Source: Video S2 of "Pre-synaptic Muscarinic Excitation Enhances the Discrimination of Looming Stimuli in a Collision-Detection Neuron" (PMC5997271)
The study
The authors image calcium in the lobula giant movement detector (LGMD), an identified neuron in the optic lobe, while showing visual stimuli to the eye of a live dissected locust. They ask how the inputs presynaptic to its excitatory dendritic field interact, partly with locally puffed drugs acting on muscarinic receptors.

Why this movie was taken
The file's caption is only "3". By file order it should be the small translating square: a black square appears at one edge of a bright screen, stays still, then moves across until it leaves. The other video shows a looming (expanding) stimulus, so this is not certain. One LGMD is filled with a calcium indicator, Oregon green BAPTA-1 or -5N (which one is not stated for this file); in the greyscale image, brighter means more dye or more calcium. Single-panel wide-field view of the excitatory dendritic field through a 16× objective; stimulus not visible. Imaging was at 5 frames per second; no clock or scale bar. Drug condition not stated, presumably control.

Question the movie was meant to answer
Does fluorescence change in the dendrites during the stimulus, when, and in which branches?

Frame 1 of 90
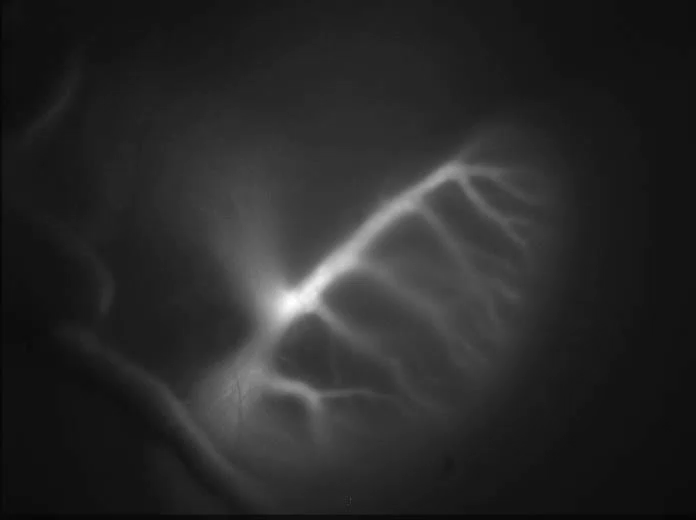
The cell on view is one LGMD, a wide-field neuron of the locust lobula that collects visual input from almost a whole eye. Its excitatory dendritic field spreads here as a fan: a thick trunk gives off successive side branches that fork into fine twigs toward the rim. In earlier work, medulla afferents, each carrying signals from one ommatidium, synapse on this fan in a retinotopic map and open calcium-permeable nicotinic channels; other dendritic fields of the cell receive feedforward inhibition, and one of them some excitation without a map (PMC9674337). Neighbouring afferents also synapse on one another. Muscarinic receptors at these contacts have been proposed to inhibit (PMC5075876), but the sign of the interaction is part of what the study asks. Summed current flows to the spike initiation zone, and the spikes, relayed to the DCMD, help drive escape.

A small moving square, if that is the stimulus, should excite a few neighbouring afferents at a time, so calcium could rise in one branch and then shift to others along the map.

For now the frame gives only a starting reference. The trunk base outshines the twigs, as expected where a thick process holds more dye, so this gradient need not mean higher calcium. The haze that flares away from the base, opposite the fan, is probably another part of the cell out of focus. Calcium activity can be judged only from each branch's change against this starting level.

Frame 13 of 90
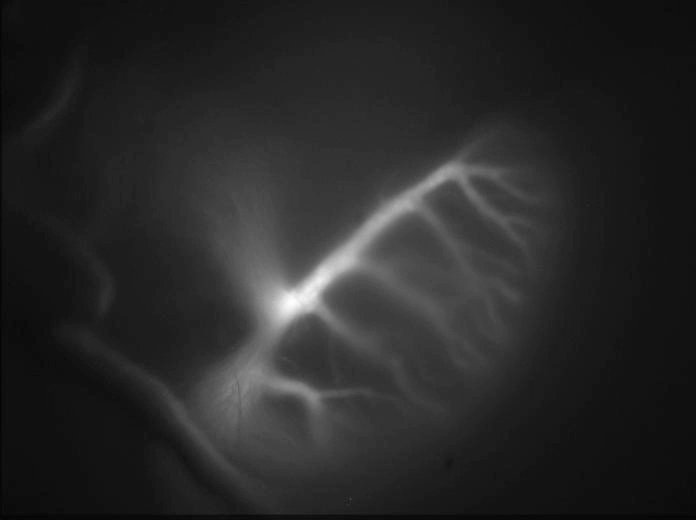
The LGMD receives no new visible excitation over these 12 frames (about 2.4 s if each movie frame is one imaging frame): no branch brightens, and the trunk stays within about 0.5% of its starting level. The one slow change is a fall of about 2% in the outer tips of the third and fourth side branches and the rim just beyond them, while the trunk and the rim nearest its base hold steady.

A decline confined to one stretch of rim does not look like bleaching or lamp drift, which the trunk would share. It is probably calcium still clearing after earlier activity in that stretch, perhaps spontaneous or from a previous stimulus, so these tips may not have started fully at rest.

The lack of any rise fits a period before the stimulus. Quiet fluorescence does not prove silent synapses, because weak, scattered input may admit too little calcium to detect, especially if the dye is low-affinity Oregon green BAPTA-5N.

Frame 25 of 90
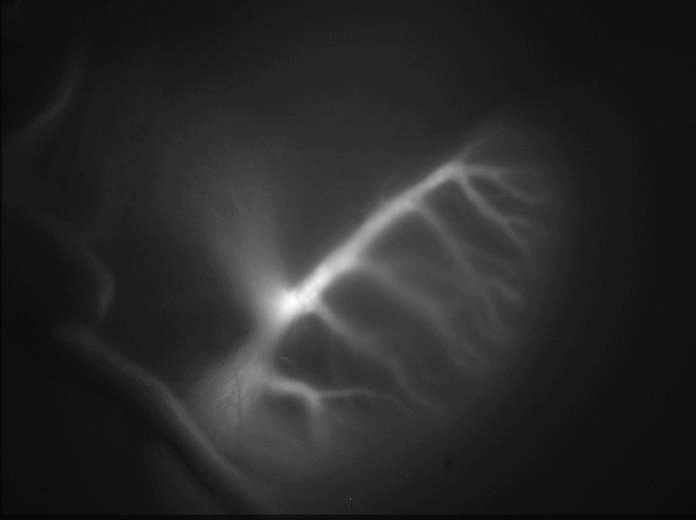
The LGMD shows its first local response: between about 2.4 and 3.6 s (if one movie frame is one imaging frame), the out-of-focus rim nearest the trunk base, around the short stub of the first side branch, gains about 8 to 10% and then holds that level to 4.8 s. The rest of the fan shares none of it, and the trunk stays flat, so lamp drift is unlikely.

A step at one end of the map, with no onward movement, fits the square appearing at the screen edge and then staying still. A few medulla afferents viewing that edge probably signal the sudden darkening. The plateau could mean that they keep firing weakly, or only that calcium leaves these twigs slowly; fluorescence alone cannot tell.

Meanwhile the outer tips of the third and fourth branches and the rim beyond them lose another 3 to 4%, ending the slow decline already under way. The site of the step marks where a sweep along the map could begin.

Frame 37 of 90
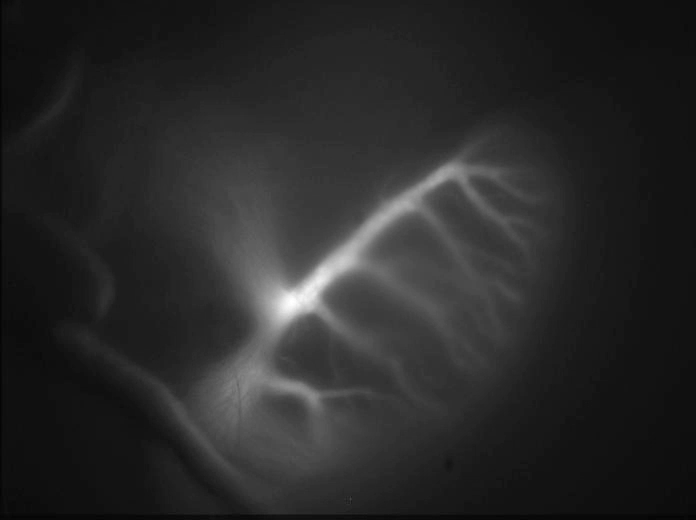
The LGMD's dendrites begin a second, larger response at the same end of the fan. From about 6.4 s (if one movie frame is one imaging frame), the rim around the first branch's short stub leaves its plateau and gains about 10% more by 7.2 s, and the edge of the rise is just reaching this branch's outer twigs. The second to outermost side branches show no rise, and the third and fourth branches' tips sit about 1% lower than at the start of this stretch.

About 4 s separate the earlier step from this renewed rise, as expected if the square waited at the edge and now starts to move. Movement would bring fresh ommatidia, and so fresh afferents, under its dark edge.

Almost at the same time, the out-of-focus part of the cell that flares from the trunk base, opposite the fan, begins to brighten by about 4 to 5%. It is too blurred to name; it could be another dendritic field, or processes nearer the spike initiation zone.

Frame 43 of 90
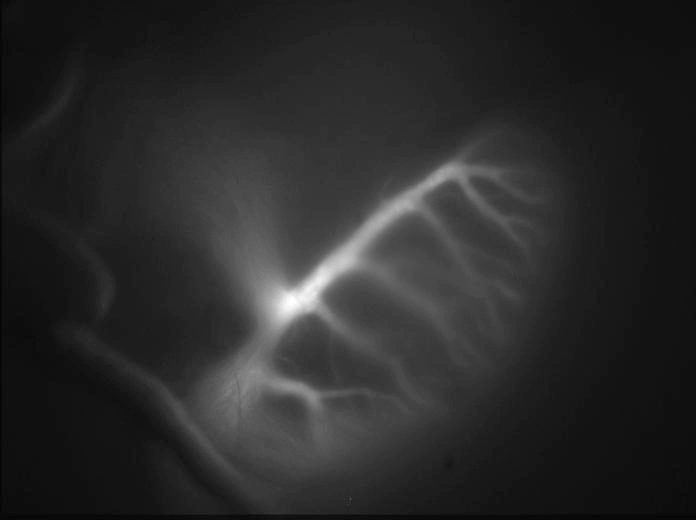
The LGMD's calcium rise has moved along the first side branch and is reaching the second. From about 7.2 to 8.4 s (if one movie frame is one imaging frame), the first branch's outer twig, until now lost in haze, gains nearly 30% and can be followed toward the rim. The outer twigs of the second branch start to brighten from about 8 s. The rim where the response began has stopped gaining, while the far-end branches change little.

This continues in one direction from the place where the earlier step occurred. A focus shift is unlikely, because the cell does not move and the neighbouring branches keep their contrast. The order fits a square now in motion, recruiting afferents from one end of the retinotopic map. In earlier work on this neuron, calcium enters through the nicotinic receptors themselves and the dendrites lack voltage-gated calcium channels (PMC9674337), so brightening should mark where synapses are active.

The out-of-focus part opposite the fan has gained about 10%, and its different regions rise together.

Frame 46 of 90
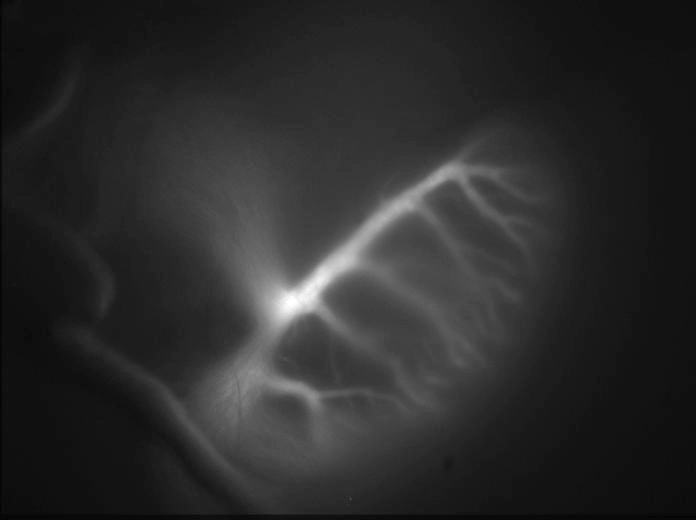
The LGMD's calcium rise is now passing from branch to branch along the rim of the excitatory fan. Within about 0.6 s (8.4 to 9.0 s, if one movie frame is one imaging frame), the outer twigs of the second side branch from the trunk base brighten first. Those of the third follow, and by the end its forked tips and neighbouring rim twigs stand out where there was only haze. The first branch's twig stays visible but gains no further, while the trunk and far-end branches change little.

This one-way order fits a small square crossing the eye and recruiting successive medulla afferents along the retinotopic map; an expanding stimulus would more likely spread outward from a centre. Within the fan, the gain is confined to fine twigs, which suggests calcium entry near active synapses.

The out-of-focus part opposite the fan nearly doubles its gain in the same interval, to almost 20%, and brightens all at once rather than in sequence. In earlier work, another dendritic field of this neuron, field C, responded in this uniform way to a dark moving dot (PMC9674337). That is a plausible identity here; calcium entry near the spike initiation zone is another.

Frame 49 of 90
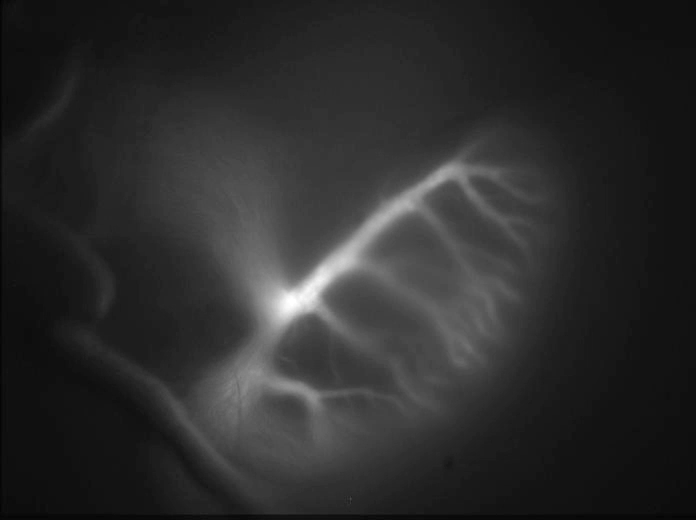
The active zone in the LGMD's excitatory field has moved on again, from the third side branch toward the fourth. Between about 9.0 and 9.6 s (if one movie frame is one imaging frame), the third branch's forked tips brighten further, then twigs at the outer end of the fourth gain and stand out most at the end. The second branch's outer twigs dim slightly, while the trunk and far-end branches show no clear change.

A front that gains ahead while fading behind supports a small object crossing the eye: afferents the square has passed probably fall quiet, and the twigs then extrude or buffer their calcium. Tips of two neighbouring branches are bright together, so the active band is fairly broad. Muscarinic excitation between neighbouring afferents could widen it, but so could overlapping retinotopic input, slow calcium clearance or scattered light; this movie alone cannot separate them.

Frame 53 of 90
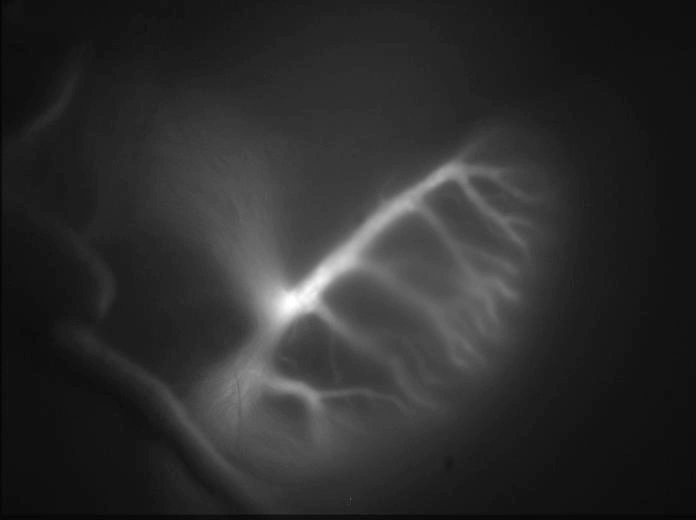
The LGMD's active zone now centres on the fourth side branch from the trunk base and is reaching the next branch toward the far end. From about 9.6 to 10.4 s (if one movie frame is one imaging frame), the fourth branch's outer tips brighten further, then its twig nearest the far end emerges from the haze. By the end the next branch's outer fork stands out too, while the third branch's forked tips lose brightness.

These branches join only through the trunk, which gains no more than the haze beside it. Calcium is therefore unlikely to be spreading inside the cell; more likely, successive medulla afferents open channels on one branch after another as the square moves. The front has advanced by roughly one branch every half second, as expected for steady motion. The third branch's tips have lost only about a tenth of their gain, so calcium entry there has dropped but clearance has barely begun.

The out-of-focus part opposite the fan reaches its peak at about 10 to 10.2 s, up by roughly a quarter, and starts to fall while the fan's front is still advancing. Its regions peak together, so it follows overall activity rather than the square's position, as an unmapped input or spiking would.

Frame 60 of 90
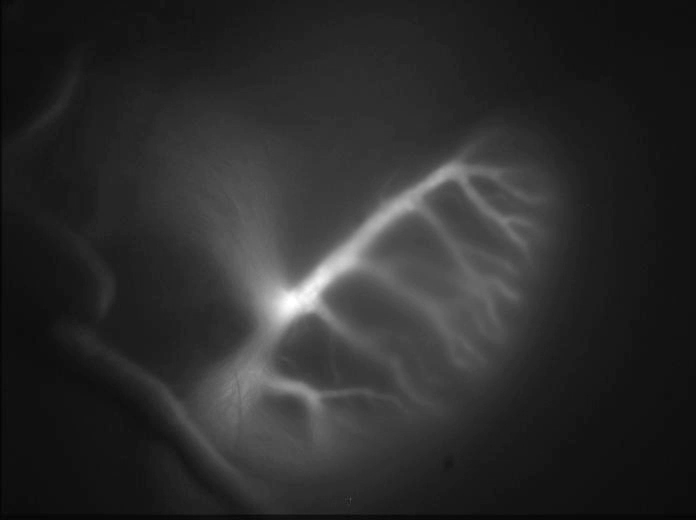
The LGMD's active zone has reached the far end of its excitatory fan, while the branches it crossed are slowly losing calcium. From about 10.4 to 11.8 s (if one movie frame is one imaging frame), the outer fork of the branch beyond the fourth rises through most of the interval, to about 35% above its level before the sweep. The twigs of the outermost branch, at the trunk's tip, follow and reach about 26%. Meanwhile the fourth branch's tips drop from about 39 to 31%, and the third's from 37 to 29%; the trunk shows no matching change.

The far-end gain is close to that of the first branch, and it continues the same one-way order, so the square is probably nearing the other edge of the visual field this fan covers. It builds up more slowly than in the third and fourth branches, perhaps because the square's path crosses this part of the map differently or because the haze blurs the onset.

Fading is much slower than onset: the afferents probably fall quiet soon after the square passes, leaving buffering and extrusion to clear calcium over several seconds. Slow dye unbinding could contribute.

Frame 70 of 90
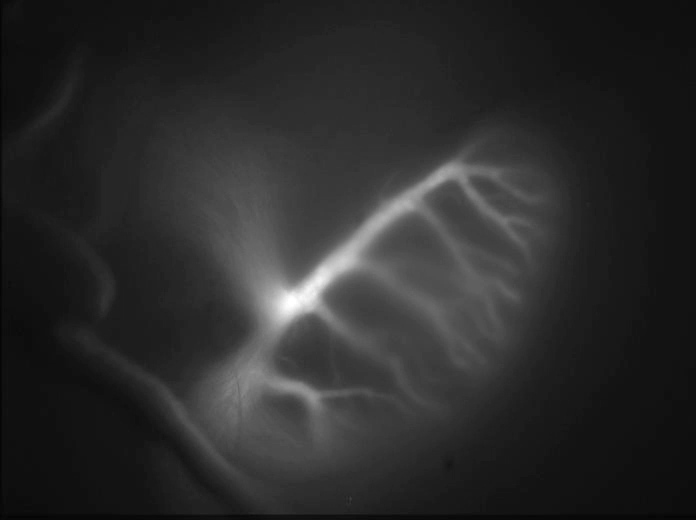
The LGMD's excitatory dendrites are now recovering everywhere. From about 11.8 to 13.8 s (if one movie frame is one imaging frame), the outermost twigs stop gaining almost at once and no crossed branch lights up again. The first to fourth branches and the fork beyond them each lose about a quarter to a third of the calcium signal they still held, and the outermost twigs somewhat less. The out-of-focus part opposite the fan fades at a similar pace.

The square has probably passed beyond the part of the eye mapped onto the visible fan, or left the screen, so few medulla afferents are still being driven. With little new entry, pumps, exchangers and buffers lower calcium, and the dye itself can prolong the tail.

Bleaching cannot account for much of this, because the trunk barely dims while every twig that brightened falls. The branches crossed first have now lost more than half of their peak gain; the far-end branches, reached last, keep most of theirs. Any feedforward inhibition at this stage leaves no distinct mark in this signal.

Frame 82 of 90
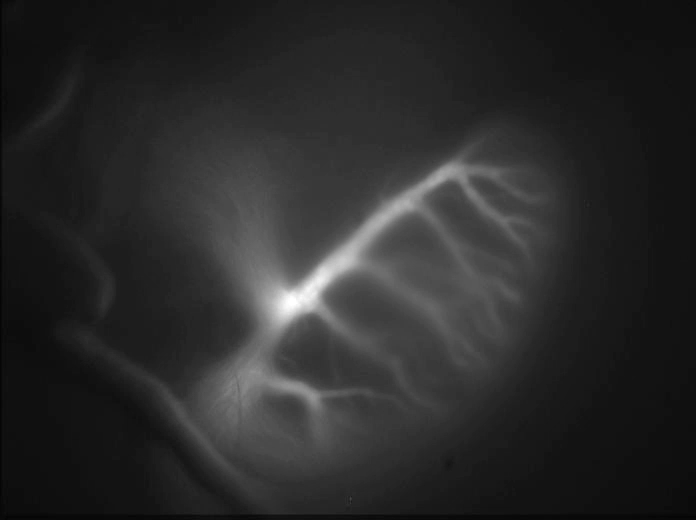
The LGMD's excitatory dendrites are still clearing calcium. From about 13.8 to 16.2 s (if one movie frame is one imaging frame), no branch brightens and no second wave crosses the fan, but every branch that responded loses about another third of its remaining signal. The first to fourth branches' outer twigs now stand about 10 to 15% above their level before the sweep, and the fork and outermost twigs 15 to 19%. The trunk changes by no more than about half a percent.

The fade is smooth and shared by all branches, as expected if entry has largely stopped and extrusion and buffering set the pace. About a third of the peak gain remains in the branches crossed first and about half in those crossed last, an order that simply follows how long each has had to recover. Slow unbinding of the dye, or weak continued firing of the afferents, could stretch the tail; the signal alone does not separate them.

The lack of any new rise also suggests that the square's disappearance, if it fell in this stretch, drove no detectable entry here.

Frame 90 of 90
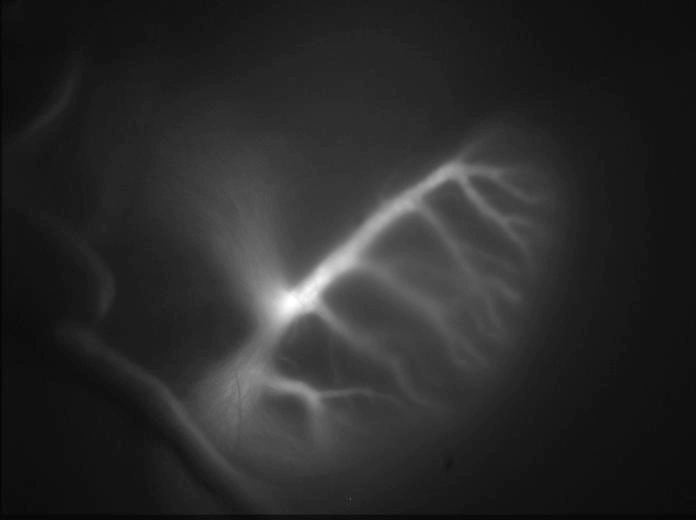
The LGMD's excitatory dendrites stay free of new responses to the end but do not fully recover: from about 16.2 to 17.8 s (if one movie frame is one imaging frame), all branches that responded keep fading slowly. About a quarter of the peak gain is left in the first to fourth branches and nearly half in the far-end twigs. Their decay, with a half-time of roughly 4 to 6 s, outlasts the movie. The rim nearest the trunk base, where the response began, is back near its plateau before the sweep but still above its starting level.

Over the whole movie, the fan first answered with a local step at about 2.4 to 3.6 s at the rim nearest the trunk base, then with a single wave that left the same place at about 6.4 s, crossed to the far end in about 4 s, and faded behind itself. That order best fits a small square that appears, waits and then drives successive medulla afferents along the retinotopic map, with no rise in the trunk beyond the surrounding haze. A second, out-of-focus part of the cell rose all at once during the sweep. How far muscarinic interactions between afferents shaped the wave cannot be judged here; that needs the same sweep with the receptors blocked or activated.

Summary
The LGMD gathers visual input through a fan of excitatory dendrites. In earlier work, cholinergic medulla afferents contact this fan in retinotopic order, calcium enters through their nicotinic synapses, and the dendrites lack voltage-gated calcium channels (PMC9674337). Here, if one movie frame is one imaging frame, the rim nearest the trunk base stepped up by about 10% at 2.4 to 3.6 s and held that level, probably as a square appeared at the screen edge and stayed still. At about 6.4 s the same rim rose again, and a wave set out from it. It reached half its height in the first branch's outer twig at about 7.8 s, the second at 8.4 s, the third at 8.9 s, the fourth at 9.4 s, the next at 10.3 s and the outermost at 10.6 s. Crossed branches faded while later ones brightened, but slowly, and none had returned to its level before the sweep by 17.8 s. An out-of-focus part of the cell, opposite the fan, also brightened, all at once, and peaked near 10 s. A small square moving across the eye and driving successive afferents best explains the one-way wave, though the stimulus is not visible.

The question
Largely answered. Fluorescence changes in the dendrites in two phases: a local step (frames 13 to 19) and a sweep (from frame 33, with the last twigs peaking near frame 61). The sweep is strongest in outer twigs, with peak gains of about 30% in the first branch, 40% in the second to fourth, 37% in the next and 27% in the outermost. The trunk gains only 3 to 4%, no more than the haze beside it. The paper's looming movie behaves differently: a local step is followed by growth outward from that spot. Without a stimulus record, linking the step to the square's appearance and the sweep to its motion remains an inference. The out-of-focus region cannot be identified; the uniform response of field C to a dark moving dot in other work (PMC9674337) makes that field a candidate. The drug condition and the muscarinic contribution remain unknown.

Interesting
1. One part of the cell answers in sequence and another all at once. The fan's twigs peak at times spread over about 4 s, while the regions of the out-of-focus part peak within a few frames of one another, before the wave ends. It may receive input without a map, or reflect spiking near the spike initiation zone. Fairly sure of the timing, unsure of the identity. Test by focusing on that part and recording membrane potential during the same sweep.

2. The rim where the wave starts steps up about 4 s before the sweep and does not fall while it waits. Afferents may keep signalling a stationary dark square, or calcium may clear slowly there. Fairly sure of the step, less of the cause. Test by removing the square at different delays after it appears.

3. The second to fourth branches' twigs brighten in about 1 s, but fading takes 4 to 6 s to halve across the fan. Slow clearance could leave a trace of the square's path lasting several seconds; prolonged afferent firing or dye binding could also do so. Sure of the asymmetry. Test with a lower-affinity dye and brief flashes to single ommatidia.

